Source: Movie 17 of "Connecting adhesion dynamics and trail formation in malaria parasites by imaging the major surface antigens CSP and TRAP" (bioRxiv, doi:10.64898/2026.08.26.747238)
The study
The authors film Plasmodium berghei sporozoites, the slender malaria parasite stage taken from mosquito salivary glands, as they glide on glass. They use orbital ring total internal reflection fluorescence (oTIRF) microscopy, which evenly excites only fluorophores close to the glass, to follow surface proteins and the motility machinery.

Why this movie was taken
It is one of two examples of actin filament imaging in gliding sporozoites, listed with the figure panel for parasites without the protease inhibitor TLCK, which is used elsewhere in the study. The parasite expresses an actin chromobody fused to GFP, a nanobody probe that recognises actin filaments. There is a single panel, shown in inverted grey, so darker means more GFP signal. The printed clock runs from 00:00 to 00:35 (read as min:s) over 71 frames, about 0.5 s apart; the methods state 1 s for this line, so the interval is slightly uncertain. Scale bar 5 µm.

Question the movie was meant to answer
How is the actin chromobody signal distributed in a sporozoite, and does that distribution change while the parasite moves?

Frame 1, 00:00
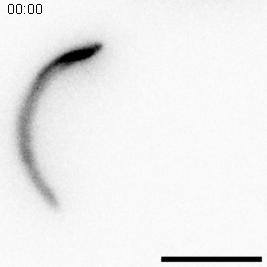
The parasite is a single salivary gland sporozoite, a crescent-shaped cell roughly 10 µm long, built to move through skin and into the liver. From other work, gliding needs no cilia or change of shape: actin filaments, up to about 0.85 µm long in P. falciparum sporozoites (PMC12019134), lie in the narrow gap between the plasma membrane and the inner membrane complex, where anchored myosin A drives them rearward. Adhesins of the TRAP family couple this flow to the substrate, so the cell advances apical end first. On glass, its curvature usually makes it glide in circles.

The chromobody reports where filaments may accumulate, and the movie asks whether that pattern shifts during gliding. The probe is already strongly polarised here: one end holds a dense patch about 2–2.5 µm long, while the rest of the body carries a weaker signal that fades toward the opposite tip. That weaker signal could be unbound probe, sparse filaments or both, and no individual filaments are resolved. Closer contact with the glass could also brighten one end in TIRF, though the whole crescent is visible.

A single frame cannot show whether the cell is gliding or which end leads. If filaments are swept rearward, the rich end should prove to be the trailing one, which its direction of travel will test.

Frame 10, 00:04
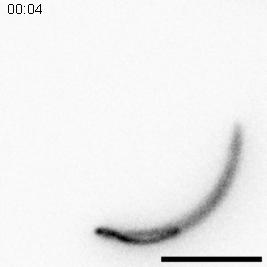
The sporozoite is gliding: the faint tip leads and the actin-rich end trails as it travels an arc of about 12 µm, more than its own length, in roughly 4 s. That places the chromobody-rich end at the rear, as expected if myosin sweeps filaments backward while adhesins hold the substrate. The cell starts slowly, at about 1–1.5 µm/s, then covers most of the arc after 00:02 at roughly 4 µm/s (about half these speeds if frames are 1 s apart). As it accelerates the crescent opens, its ends moving from 8.4 to just over 9 µm apart and then back to about 8.8, as if the rear briefly drags.

The rear pool also changes. It stays a compact cap early on, sending wisps forward, but by 00:04 it has thinned into two lines along the cell's edges, enclosing a paler interior and reaching about 4 µm from the rear tip. This suggests cortical actin bundles, though single filaments are not resolved. The probe may have redistributed along these tracks as rear filaments disassembled or rearranged; rolling of the cell or lifting of its rear could also contribute. A separate, body-wide brightening of about 1.4-fold lasts one frame at 00:01. Similar flashes occur in other parasites of this study, so momentarily deeper excitation is likelier than filament assembly.

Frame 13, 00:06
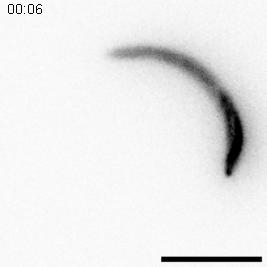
The sporozoite is still gliding fast along its circular path, covering about 8 µm, slightly more than a quarter turn, in roughly 1.5 s. That is about 5 µm/s, or half that if frames are 1 s apart, and both ends advance by similar amounts, so the cell moves as a coherent crescent with its faint end leading.

The actin-rich pool stays at the rear but changes form quickly. The two lines give way within one frame to a dense patch about 2 µm long behind a paler zone edged by thin signal, which reaches about 4 µm forward. Probe accumulation at the rear thus persists during fast gliding, probably as a cortical filament array. The rapid recovery weakens my earlier suggestion of rear filament disassembly, and rolling or changing contact with the glass is at least as likely, although fast filament rearrangement remains possible.

At 00:06 the whole body brightens by about 1.4-fold and looks wider on its concave side, as in the one-frame flash at 00:01. Momentarily deeper excitation probably makes the edge lines look stronger here, so this frame alone is poor evidence for new filaments.

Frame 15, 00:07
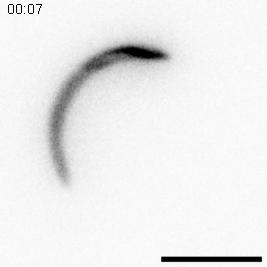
The sporozoite keeps gliding on its circle, faint apical end leading, and turns slightly more than a quarter circle (about 8 µm) in two frames. Both ends advance together, but the second step is clearly longer than the first: roughly 5–6 µm/s, then 9–10 µm/s, or half that if frames are 1 s apart. Uneven speed fits force being transmitted through adhesions that form and release, since discrete, rapidly turned-over adhesion sites are known from other work (PMC12884444), though adhesions are not labelled here.

The chromobody pool stays at the rear while the long two-lined form becomes a compact patch about 2–2.5 µm long. The patch first sits ahead of a paler rear tip, then extends closer to it. A weaker zone remains about 3.5–4 µm from the rear, near where the dense lines ended before, suggesting a lasting arrangement whose visibility changes. Body signal falls back to its usual level after the flash at 00:06 and rises again, more weakly, at 00:07. These shared swings probably reflect excitation depth or glass contact and exaggerate how much the patch shrinks and regrows.

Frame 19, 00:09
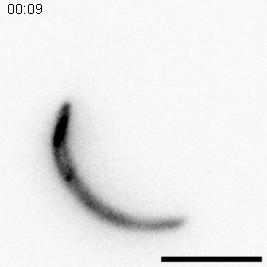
The sporozoite keeps gliding apical end first but has slowed. It advances about 6–6.5 µm along its circle in four steps, falling from roughly 4 to 2.5 µm/s before rising again to about 3 µm/s (half that if frames are 1 s apart). Both ends advance almost equally, so propulsion still carries the crescent as a unit, probably with more adhesive drag than in the preceding fast step.

The chromobody pattern is steadier than before. A dense patch about 2 µm long sits just ahead of a paler rear tip, and a smaller accumulation stays about 3.5–3.7 µm from that tip. Both travel with the cell, whereas a filament bundle locked to the glass would slip backward through it by the distance travelled. They probably mark filament pools maintained by turnover or held in place, although any flowing filaments within them are unresolved. From other work, chromobody signal gathers near the nucleus in about a fifth of sporozoites (PMC12019134), so the smaller pool could sit there; the paler stretch behind it could also be an organelle partly excluding the probe.

The smaller pool looks darkest at 00:09, but the whole body brightens about 1.5-fold in that one frame, so this is probably a change in excitation depth or contact, not filament growth.

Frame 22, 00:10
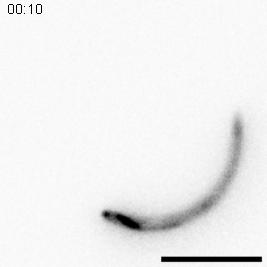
The sporozoite speeds up and then slows again, still gliding apical end first. It covers about 6 µm of its circle in three steps, at roughly 3.5–4, then 5–5.5, then 3.5 µm/s (half that if frames are 1 s apart). Front and rear advance almost equally and the end-to-end distance stays near 8.3 µm, so the force moves a crescent that does not visibly stretch, even as the adhesive load probably varies.

The chromobody-rich rear pool persists throughout. The wider body returns to its usual level in the first step, after the flash at 00:09, so that dimming says nothing about filament loss. The smaller accumulation about 3.5 µm from the rear, however, becomes fainter than it was before the flash and is only a broad smudge by 00:10. My suggestion that it was a maintained pool is therefore weakened: it was transient or only intermittently visible, through filament turnover or rolling of the cell.

By 00:10 the rear signal has separated into a small spot at the very tip and a dense patch just ahead. The spot could be filaments delivered to the rear end, or a tip brought closer to the glass; a single frame cannot decide.

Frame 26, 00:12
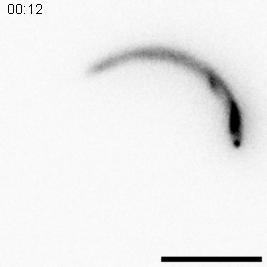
The sporozoite keeps gliding apical end first, covering about 9 µm, or a third of its circle, in four steps. It speeds up to about 5.5 µm/s, slows to roughly 3.5, then returns to about 5 (half that if frames are 1 s apart). Front and rear advance in near step, so adhesive drag probably varies while the crescent keeps its shape.

The dense chromobody patch stays just ahead of the rear tip through both fast and slow steps, so its persistence does not depend on speed. The tip spot is strong by 00:11, gone in the next frame as the tip pales, and back by 00:12. This weakens the idea of steady filament delivery and favours a lasting tip pool that moves in and out of the TIRF zone, although rapid filament turnover is not excluded.

The forward accumulation also returns at 00:12, on the concave side about 3.5 µm from the rear. Its return to the same place suggests a preferred site, perhaps bordering the nucleus, revealed intermittently by rolling or rebuilt by filament assembly.

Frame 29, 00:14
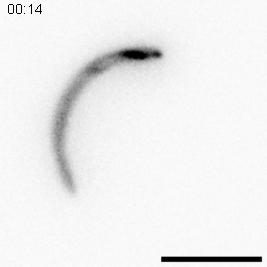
The sporozoite slows and then recovers, advancing apical end first by about 6.5 µm in three steps: roughly 2–2.5, then 6, then 4.5–5 µm/s (half that if frames are 1 s apart). The slow step is about half its usual pace and far from a stall. Front and rear advance almost equally and stay just over 8 µm apart, so the cell did not visibly stretch. Stronger adhesion followed by release would explain the rhythm, though a brief drop in motor force would look the same.

The chromobody-rich rear patch persists throughout, and during the slow step its signal extends to the tip spot. The tip then pales in the fast step and recovers only weakly by 00:14. The forward accumulation also softens, but stays about 3.3–3.4 µm from the rear as the cell moves twice that distance. This supports a preferred site that travels with the parasite. Simultaneous fading at both sites could reflect lifting or rolling as adhesion released, or blur in the fast step, though filament turnover remains possible.

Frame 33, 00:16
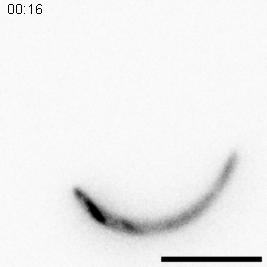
The sporozoite accelerates through four successive steps with its apical end leading, covering about 10 µm and turning roughly 135° around its circle. Speed climbs from about 3.5–4 to 5, then 5–5.5, then 6.5–7 µm/s (half that if frames are 1 s apart). The two ends stay about 8.2 µm apart, so the crescent moves as a unit. A steady climb suggests falling adhesive drag or better-coordinated motor force, rather than one abrupt release, but neither is labelled.

The chromobody pattern stays steady while the cell travels about its own length, apart from a body-wide flash in the first frame that probably reflects excitation depth or contact. The dense rear patch persists just ahead of the tip, and the forward accumulation stays about 3.2 µm from the rear in every frame, separated from it by a paler stretch. That strengthens the case for a preferred site, probably held in place or renewed by turnover.

The tip spot is strongest at 00:15, then weakens and blends into fainter signal in the fastest step, where the forward accumulation remains clear. Fading at both sites together is therefore not a regular consequence of fast gliding, weakening the adhesion-release explanation I offered at 00:14; the tip alone may pale or blur with speed.

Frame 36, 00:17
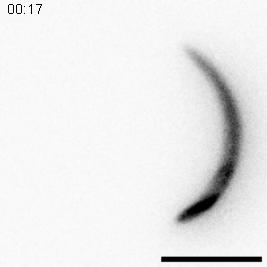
The sporozoite drops from the previous fast step to a slower glide, then regains speed apical end first, at roughly 3.5, then 4, then 4.5 µm/s (half that if frames are 1 s apart). It covers about 6 µm and turns some 75°. The end-to-end distance appears to grow by about 0.3 µm, from 8.2–8.3 to 8.5–8.6 µm. That could be slight flattening of the crescent as the rear drags, or better visibility of the faint apical tip.

The chromobody-rich rear patch persists. The tip spot is distinct during the first two steps, then merges with the patch at 00:17. The forward accumulation spreads, then sharpens, but stays about 3.3–3.5 µm from the rear, again supporting a preferred site that travels with the cell.

At 00:17 the whole body brightens about 1.6-fold in one frame, most in its middle and along its concave side, while the already dense rear has little room to brighten further. New filaments would not appear body-wide so fast. Momentarily deeper excitation, as the similar flashes in other parasites of this study suggest, or closer contact with the glass explains it better, and may also account for the merged tip.

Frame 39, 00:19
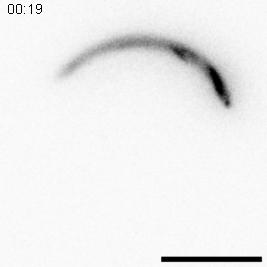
The sporozoite surges and then brakes, apical end first, at about 6.5, then 4–4.5, then 2.5–3 µm/s (half that if frames are 1 s apart). It covers nearly 7 µm and turns about 80°. Graded slowing suggests rising adhesive drag or falling motor force. End-to-end distance shortens to about 8.3 µm in the surge and returns to 8.6 µm as the cell slows, too small a change to separate bending from altered tip visibility.

The body-wide brightening at 00:17 vanishes in one frame. So brief a flash rules out lasting filament assembly and fits a momentary change in excitation depth or glass contact. The tip is pale in the fast frame, then shows as a distinct spot as the cell slows, while the dense chromobody patch just ahead persists.

The forward accumulation is diffuse in the surge, then sharpens about 3.5 µm from the rear. By 00:19 it looks like a short oblique strand, with thin signal extending back toward the rear patch. Cortical bundles are plausible, perhaps beside the nucleus, though single filaments remain unresolved.

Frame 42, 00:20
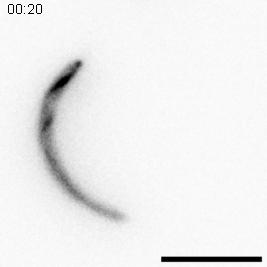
The sporozoite breaks out of its slow phase and surges apical end first, at roughly 6.5–7, then slightly over 7, before easing to 4–4.5 µm/s (half that if frames are 1 s apart). It covers about 9 µm and turns some 115°. The rapid recovery fits release of adhesions that had been dragging, or renewed motor force. The ends come closer, from about 8.6 to 8.0 µm, so the crescent may curl slightly more, although the faint apical tip is hard to place.

The dense chromobody patch keeps its place just over 1 µm ahead of the rear tip, and the forward accumulation stays about 3.5 µm from it, shrinking from an oblique strand to a short, compact mark by 00:20. Both sites thus survive even this fast run, supporting anchoring or local renewal of filaments.

The tip spot softens at the surge and sharpens again as the cell slows. Recurrent lifting of the rear could explain this, but so could motion blur.

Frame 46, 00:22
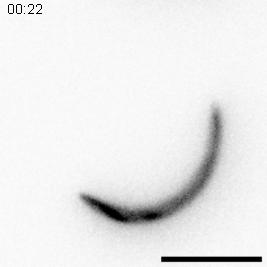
The sporozoite slows, then surges apical end first, at roughly 2–2.5, then 2.5, 4, and finally 7–8 µm/s (half that if frames are 1 s apart). It covers about 8 µm and turns nearly 110°, almost half of this in the last step. Accumulated adhesive drag giving way would fit, as would better-coordinated motor force. The ends stay 8–8.4 µm apart, so the parasite still moves as a coherent crescent.

The chromobody tip spot blends into the rear patch before the fastest step, so motion blur alone does not explain its earlier softening. The forward accumulation stays about 3.4–3.7 µm from the rear throughout, with paler signal between it and the dense patch.

At 00:22 that accumulation darkens abruptly, but the whole body brightens with it, by about 1.45-fold in a single frame. Its darkening is therefore no sign of local filament growth; momentarily deeper excitation, or closer contact with the glass, is likelier. Because excitation may have changed, this frame also cannot show whether the surge pressed the cell down or lifted it.

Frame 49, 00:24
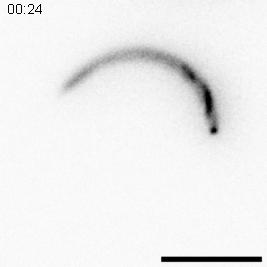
The sporozoite sustains its surge for one more cycle, gliding apical end first at roughly 5.5–6, then 7.5–8, then 5 µm/s (half that if frames are 1 s apart). It covers about 9.5 µm and turns some 130°. Its ends stay about 8 µm apart, so motor force still drives an almost rigid crescent even as the adhesive load probably varies.

The flash at 00:22 subsides in one step and the apical half stays faint, so the brightening left no new filament pool there. The dense chromobody patch and the forward accumulation, about 3.1–3.6 µm from the rear, both persist for about a body length of travel, as expected for sites anchored or renewed within the parasite.

The tip spot emerges, pales in the fastest step, then returns at 00:24 as a compact dot separated from the patch by a paler stretch. Its quick return supports a lasting tip pool hidden by lifting, rolling or motion blur, though rapid filament turnover remains possible.

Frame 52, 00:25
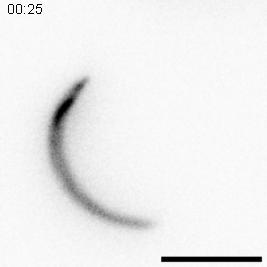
The sporozoite accelerates into another surge, apical end first, at roughly 4, then 6–6.5, then 7–8 µm/s (half that if frames are 1 s apart). It covers nearly 10 µm and turns about 130°. Its ends stay 7.6–8.1 µm apart, so the crescent moves almost rigidly while adhesive drag probably falls or motors pull in better concert.

The chromobody pattern now changes more than the glide does. The forward accumulation persists through the first step, about 3.1 µm from the rear, then is lost as the body ahead brightens in a one-frame flash. The flash fades by 00:25, yet the accumulation stays indistinct, so brighter surroundings alone cannot explain the loss. Nor can fast motion, since it stayed visible in a similarly fast step at 00:23. The parasite may have rolled that site away from the glass, or filaments there may have disassembled.

The dense rear patch survives. The tip spot weakens, returns during the second step, then fades in the fastest one, consistent with local lifting, motion blur or turnover.

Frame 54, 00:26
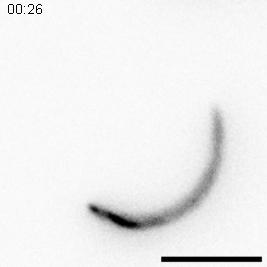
The sporozoite sustains its surge, gliding apical end first at about 7, then roughly 8 µm/s (half that if frames are 1 s apart). It covers nearly 8 µm and turns just over 100°, with its ends steady at about 8 µm apart. Three successive steps near top speed suggest adhesions forming and releasing smoothly enough for motor force to keep driving the whole crescent, rather than a single abrupt slip.

The chromobody-rich rear patch persists about 1–2.5 µm from the tip, and by 00:26 its front lies toward the convex edge, as a cortical filament array would. The tip signal returns in the first step and remains as a small spot in the second, fastest one, though weaker and less sharply bounded than in slow steps. Fast motion therefore does not always hide it. The tip has so far been paler and its edge softer in most fast steps, so blur or lifting probably still contributes, alongside roll or filament turnover.

The forward accumulation does not clearly recover: only faint, broad signal lies about 3.4 µm from the rear at 00:26. It is therefore less constant than the rear pool.

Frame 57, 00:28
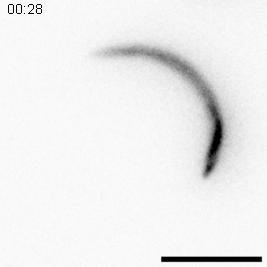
The sporozoite's surge breaks: it brakes to roughly 3.5–4 µm/s, about half its previous pace, then re-accelerates apical end first to about 4.5 and then 6–6.5 (half that if frames are 1 s apart). It covers about 7–7.5 µm and turns some 95°. Its ends stay 8.0–8.5 µm apart, so adhesive drag or motor output probably changed while the crescent kept its shape.

The chromobody tip spot is most distinct in the slowest step, separated from the rear patch by a paler stretch. In the next step tip and patch merge into a continuous zone about 2.7 µm long while the whole body brightens about 1.5-fold for one frame. That flash probably reflects deeper excitation or closer glass contact, so the merger is not evidence of new filaments. By 00:28 both changes have reversed and the tip has paled in the faster step, while the dense patch persists toward the convex edge, about 1–3 µm from the rear.

The forward accumulation shows only as weak signal about 3.3 µm from the rear, then becomes indistinct, so its absence now outlasts individual speed changes.

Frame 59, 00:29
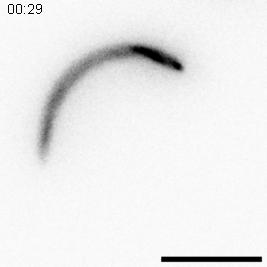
The sporozoite completes its surge and then brakes, still gliding apical end first, at roughly 7.5–8 and then 4–4.5 µm/s (half that if frames are 1 s apart). It covers a little over 6 µm and turns about 80°. Its ends stay 8.1–8.3 µm apart, so changing adhesive drag or motor output again acts on an almost rigid crescent.

In the fast step the front body fades while the chromobody tip spot sharpens into a dot, an exception to the tip's usual paleness at speed. Motion blur should soften both, so the parasite may tilt or roll, bringing its rear nearer the glass as its front lifts; local filament turnover is an alternative. As the cell slows, the body brightens in one frame, about 1.4-fold at the front and less at the dense rear, and the gap between tip and patch partly fills, leaving a nearly continuous zone about 2.6 µm long. This resembles the earlier flashes, so deeper excitation could produce it without a reversal of the tilt.

The forward accumulation shows weakly about 3.2 µm from the rear in the fast step but is indistinct by 00:29. The dense rear patch remains the only constant pool.

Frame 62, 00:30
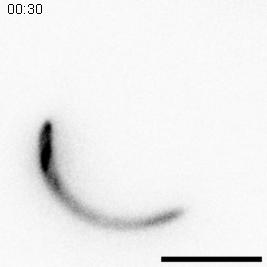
The sporozoite shakes off its brief braking and surges again, apical end first, at roughly 5.5, then 6.5-7, then 5-5.5 µm/s (half that if frames are 1 s apart). It covers about 9 µm and turns some 115°. Its ends stay 8.0-8.4 µm apart, so motor force still drives a nearly rigid crescent.

The dense chromobody patch persists, reaching about 2.5 µm from the rear. The tip pales as the cell accelerates, while the apical end also fades in the fastest step; both darken again by 00:30. This weakens the seesaw tilt I proposed at 00:29, since the two ends now dim and recover together. The mid-body stays pale as they recover, so contact with the glass probably varies along the crescent, although local filament turnover is possible.

The forward accumulation re-emerges about 3.0-3.4 µm from the rear. Its return to its former position supports a lasting preferred site, either hidden or depleted during the preceding seconds.

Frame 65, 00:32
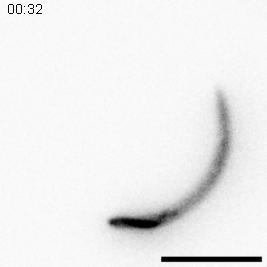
The sporozoite settles into its most even glide so far, apical end first, at about 4.5–5 µm/s and easing only slightly over three steps (half that if frames are 1 s apart). It covers nearly 7 µm and turns about 85°. Adhesion turnover and motor force are probably better balanced here than in the surge-and-brake cycles.

End-to-end distance grows from 8.1 to about 8.6 µm, and the rear third looks straighter than the curved front. Drag at the rear could open the crescent, so "almost rigid" was probably too strong, although signal lying along different edges could exaggerate the bend.

The chromobody-rich rear pool merges with the tip into a nearly continuous zone about 2.6 µm long. Just ahead, the forward accumulation sharpens into an oblique strand on the concave side, centred about 3.1 µm from the rear, with the dense patch's front on the convex side. Its return again supports a preferred site, possibly cortical bundles. The middle and front body also brighten while the apical tip fades, so changing glass contact or roll may contribute.

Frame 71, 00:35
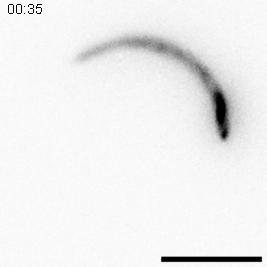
The sporozoite loses speed steadily for five steps, from about 4 to just under 2 µm/s, its slowest pace since the start, then recovers to nearly 3 by the end (half that if frames are 1 s apart). It still leads with its apical end, covering about 8 µm and turning roughly 100°. Its ends stay about 8.4–8.5 µm apart, so gradually rising adhesive drag or weakening motor force is likelier than sudden sticking.

The chromobody-rich rear pool persists. The forward strand first blends into it, extending signal to about 3–3.5 µm from the rear, most strongly in a one-frame body-wide flash at 00:33 that probably reflects excitation depth or contact. It then recedes; by 00:35 the patch ends sharply about 2.4 µm from a distinct tip spot, with only a faint smudge beyond the pale gap, near the forward site. Tip and patch stay largely merged during the slow steps and separate with renewed speed, so the tip spot does not simply track slowing. Roll, glass contact or filament turnover could rearrange these details.

Across the movie, rear polarity persists through wide speed changes, while its fine pattern varies. That fits rearward filament accumulation during gliding, but the flow itself remains unresolved.

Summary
The sporozoite carries a persistent actin-rich pool at its trailing end as it glides nearly six (about 5.7) counterclockwise laps on nearly the same circle, apical end first. From other work, myosin A drives actin filaments rearward beneath the plasma membrane, and TRAP-family adhesins turn that flow into forward movement. In P. falciparum sporozoites, filaments arrive at the basal end faster than they disassemble (PMC12019134), and the actin-binding protein coronin gathers at the rear of gliding P. berghei (PMC4943629). Filaments should therefore gather at the rear, where the chromobody is already concentrated at 00:00.

The parasite starts slowly, is gliding fast by 00:04, and then surges and brakes repeatedly. Its fastest step is 9–10 µm/s at 00:07; it slows to 2–2.5 µm/s near 00:08, 00:13 and 00:21, runs near 7–8 µm/s around 00:26, is steadier by 00:32 and falls below 2 µm/s before 00:35. The mean is about 4.6 µm/s by the clock, or 2.3 µm/s at 1 s per frame, which is closer to the 2 µm/s reported for sporozoites on glass (PMC4943629). Changing adhesive drag probably contributes, but adhesions and motors are unlabelled.

The rear pool rearranges without being lost. Edge lines extend forward at 00:04–00:06, a compact patch then dominates, a tip spot comes and goes, and a forward accumulation appears intermittently, clearly at 00:19 and 00:32. Body-wide brightenings lasting one frame, as at 00:09, 00:17 and 00:22, recur in other parasites of this study and probably reflect excitation depth or contact, not actin assembly.

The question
The chromobody signal is strongly polarised to the rear, with weaker signal fading toward the apical tip. This movie shows clearly that the polarity persists during gliding, at 00:00, 00:10, 00:19, 00:26 and 00:35, through fast and slow phases. The study's other actin example is also rear-rich.

Whether the distribution changes is only partly answered. Its fine pattern does: compare the edge lines at 00:04, separate spot and patch at 00:10, forward strand at 00:19 and its near absence at 00:26. However, rolling, changing glass contact or uneven excitation could produce some of this in TIRF. Because polarity precedes fast gliding, the movie cannot show that gliding creates it. Rearward flow and single filaments are unresolved, and this is one cell without a control probe.

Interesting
1. An intermittent forward accumulation repeatedly appears about 3–3.7 µm from the rear. It could mark a preferred filament site, perhaps beside the nucleus, where chromobody signal gathers in about a fifth of sporozoites (PMC12019134). I am moderately confident that the position recurs, but not of its cause. Imaging it with nuclear and inner membrane complex markers in three dimensions would test this.

2. The rear pool often splits into a tip spot and a patch just ahead. The spot tends to be paler in fast steps, but with clear exceptions, as at 00:28. They could be separate filament pools, or one pool partly lifted from the glass or blurred. I am confident of the split and unsure of its origin. A membrane or free fluorescent reference with shorter exposures, plus photobleaching of each part and jasplakinolide or cytochalasin D, would separate contact and blur from turnover.

3. Speed varies severalfold while rear polarity persists, so total rear actin may not set speed. Adhesion turnover or coordination could. My confidence is low to moderate because the rear signal is partly saturated. Unsaturated imaging with labelled TRAP or traction-force measurements, correlated with speed across many cells, would test this.

